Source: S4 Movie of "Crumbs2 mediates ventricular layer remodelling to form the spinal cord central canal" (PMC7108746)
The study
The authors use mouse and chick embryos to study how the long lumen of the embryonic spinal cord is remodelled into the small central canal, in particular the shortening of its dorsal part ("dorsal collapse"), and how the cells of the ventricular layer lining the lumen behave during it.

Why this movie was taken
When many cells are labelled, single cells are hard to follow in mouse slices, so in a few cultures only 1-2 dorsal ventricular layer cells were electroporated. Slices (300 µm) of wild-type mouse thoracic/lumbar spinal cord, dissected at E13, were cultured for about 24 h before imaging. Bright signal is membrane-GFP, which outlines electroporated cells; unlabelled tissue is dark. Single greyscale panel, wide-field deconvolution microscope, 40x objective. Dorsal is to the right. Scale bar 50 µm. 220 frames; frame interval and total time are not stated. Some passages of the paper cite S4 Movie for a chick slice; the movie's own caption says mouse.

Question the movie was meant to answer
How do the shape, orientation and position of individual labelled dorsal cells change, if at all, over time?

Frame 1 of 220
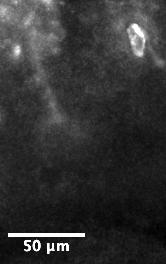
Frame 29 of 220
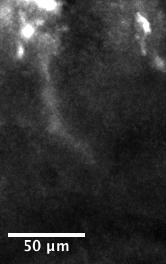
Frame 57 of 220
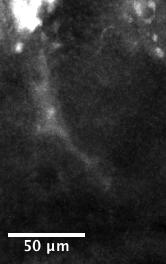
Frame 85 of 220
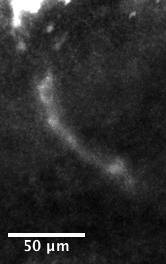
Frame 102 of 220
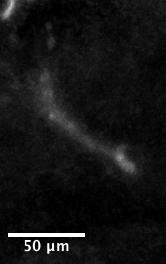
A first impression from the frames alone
The elongated cell seems to slide around a fixed corner in the tissue. Seen: the shaft bends at nearly the same place (within about 5 µm by eye) from the first frames to about 138, while the front advances tens of µm and the rear is drawn in. The bend often carries a bright spot (e.g. 76, 94, 113, 138). It is lost at about 141-151 as the tail passes it. The notes do not explain this. Inference: a fixed bend in a moving cell suggests a local adhesion or an obstacle (vessel, fibre bundle, neighbouring soma) that turns a radial path into a dorsal one. That would be a local guidepost for reorientation rather than a gradual rotation of the whole cell. Alternatively, the bend is simply a stiff shape of a mostly stationary process.

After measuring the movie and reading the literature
One cell keeps its bend while changing shape
In one labelled cell in a mouse spinal cord slice, a broad bend stays within several micrometres in the picture while a new process grows at an angle and the old tail is later drawn in past it; whether anything in the tissue holds the bend was not tested.

First, what is missing. A guidepost would need the z-stack, a label for whatever lies at the bend, and disruption of it. None is available. The one related test that could be run, registration to the tissue, did not show a corner fixed in the tissue. Everything below concerns one cell in one movie.

The cell begins as a process running from the top of the field towards the midline and ends as a bright, branched body. Its bend is real and long-lived. Fitting a line to each limb puts it within about 5 µm in x and 7 µm in y between frames 5 and 138, loosely at first and to about 2 px after frame 91. A curvature-based apex wanders by about 20 µm, because this is a broad curve. The front grows mostly before frame 50 and is nearly stationary by 90 (by eye). The rear thins later. Its tail turns near the old bend at frames 152-156, at two of three thresholds.

Several measurements go against sliding round a fixed corner. The front limb swings by 18 degrees and the angle between limbs closes from 143 to 128. The rear limb's signal rises before it falls, and the front gains about five times what the rear loses. Transfer of cell content is therefore inferred, not shown; focus and saturation may contribute. Some bright patches move rearward. The brightest spot sits near the bend in only 32% of frames, against 17% by chance. Tissue on the concave side and tissue below move in opposite directions; the bend keeps within about 6 µm of the former and drifts 12-16 µm relative to the latter (closure error 1-8 px).

The reading I favour, at about even odds, is ordinary: a new process grows at an angle and the old one is withdrawn roughly along its own path through tissue. Tilt through depth or tissue shear is the main rival. Stress may contribute to the late retraction. Chick S3 has one process draped over a labelled neighbour, seen by eye and not tracked; no measured repeat was found in the five movies opened.

The paper already reports reorientation before delamination, citing this movie for three mouse cells, and dorsal reaching in chick. Its time-lapse figures, Fig 3 and S3 Fig, do not show this cell. Radial glia in rat spinal slices move by somal translocation. What remains new is a description of one cell's persistent bend and tail path; its cause is untested.

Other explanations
1. Local guidepost (adhesion, vessel, fibre bundle, neighbour), about 10%. For: tight bend after frame 91; modest excess of bright spots; chick S3 draping, 1 cell by eye. Against: no structure visible; looser early position; limbs change angle; about 12-16 µm drift relative to tissue below. No label or disruption test exists.
2. Projection of a process tilting in depth, and/or tissue shear shaping the shaft, about 25%. For: wide-field, intensity/focus jump at 102-103, opposite tissue motion on the two sides, unconserved signal. Against: tail turns near the same place. Needs the z-stack.
3. Stiff shape of a mostly stationary process, about 10%. For: front nearly stationary after about 90. Against: angle between limbs changes; the tail turns at the corner rather than carrying it along.
4. Late retraction and rounding from stress, not excluded: PMC3989586 treats process retraction, blebbing and shrinkage as signs of unhealthy cells. It does not explain the early bend.
5. A second, out-of-focus process from the left, in line with the front limb, may confuse the tail end; about 5% as the main cause.

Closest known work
Nearest opened: PMC7108746, the source (passages, Fig 3, S3 Fig): same cell type and movie; already reports reorientation and dorsal reaching. Left as new: only the description, in 1 cell, of a persistent bend and a tail that turns near it.
PMC3989586 (opened in passages): rat spinal slices; radial glial cells migrate largely by somal translocation, shortening a pial leading process. Same: movement along an existing process. Differs: radial and pialward; no bend in the passages read.
PMC6956438 (opened by keyword): the passages returned had no live imaging or bend.
Not opened (search results only): PMC5532600, PMC4920171, PMC3567028. PMC8395932 was requested but not read (limit reached).

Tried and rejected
Discarded: y=196 windows in a check (search cut off near the scale bar, false constant +2 px); LL and LR regions in a check (possible bar contamination) and its gap-1 values (shared frames); automatic tips; tail tips at 134-146 in a check (fragments). Tested and not supported: bend fixed to the tissue as a whole; a spot permanently at the bend; simple conserved transfer of signal from rear to front. Rigid rotation of the whole cell is not supported because the two limbs change angle differently.

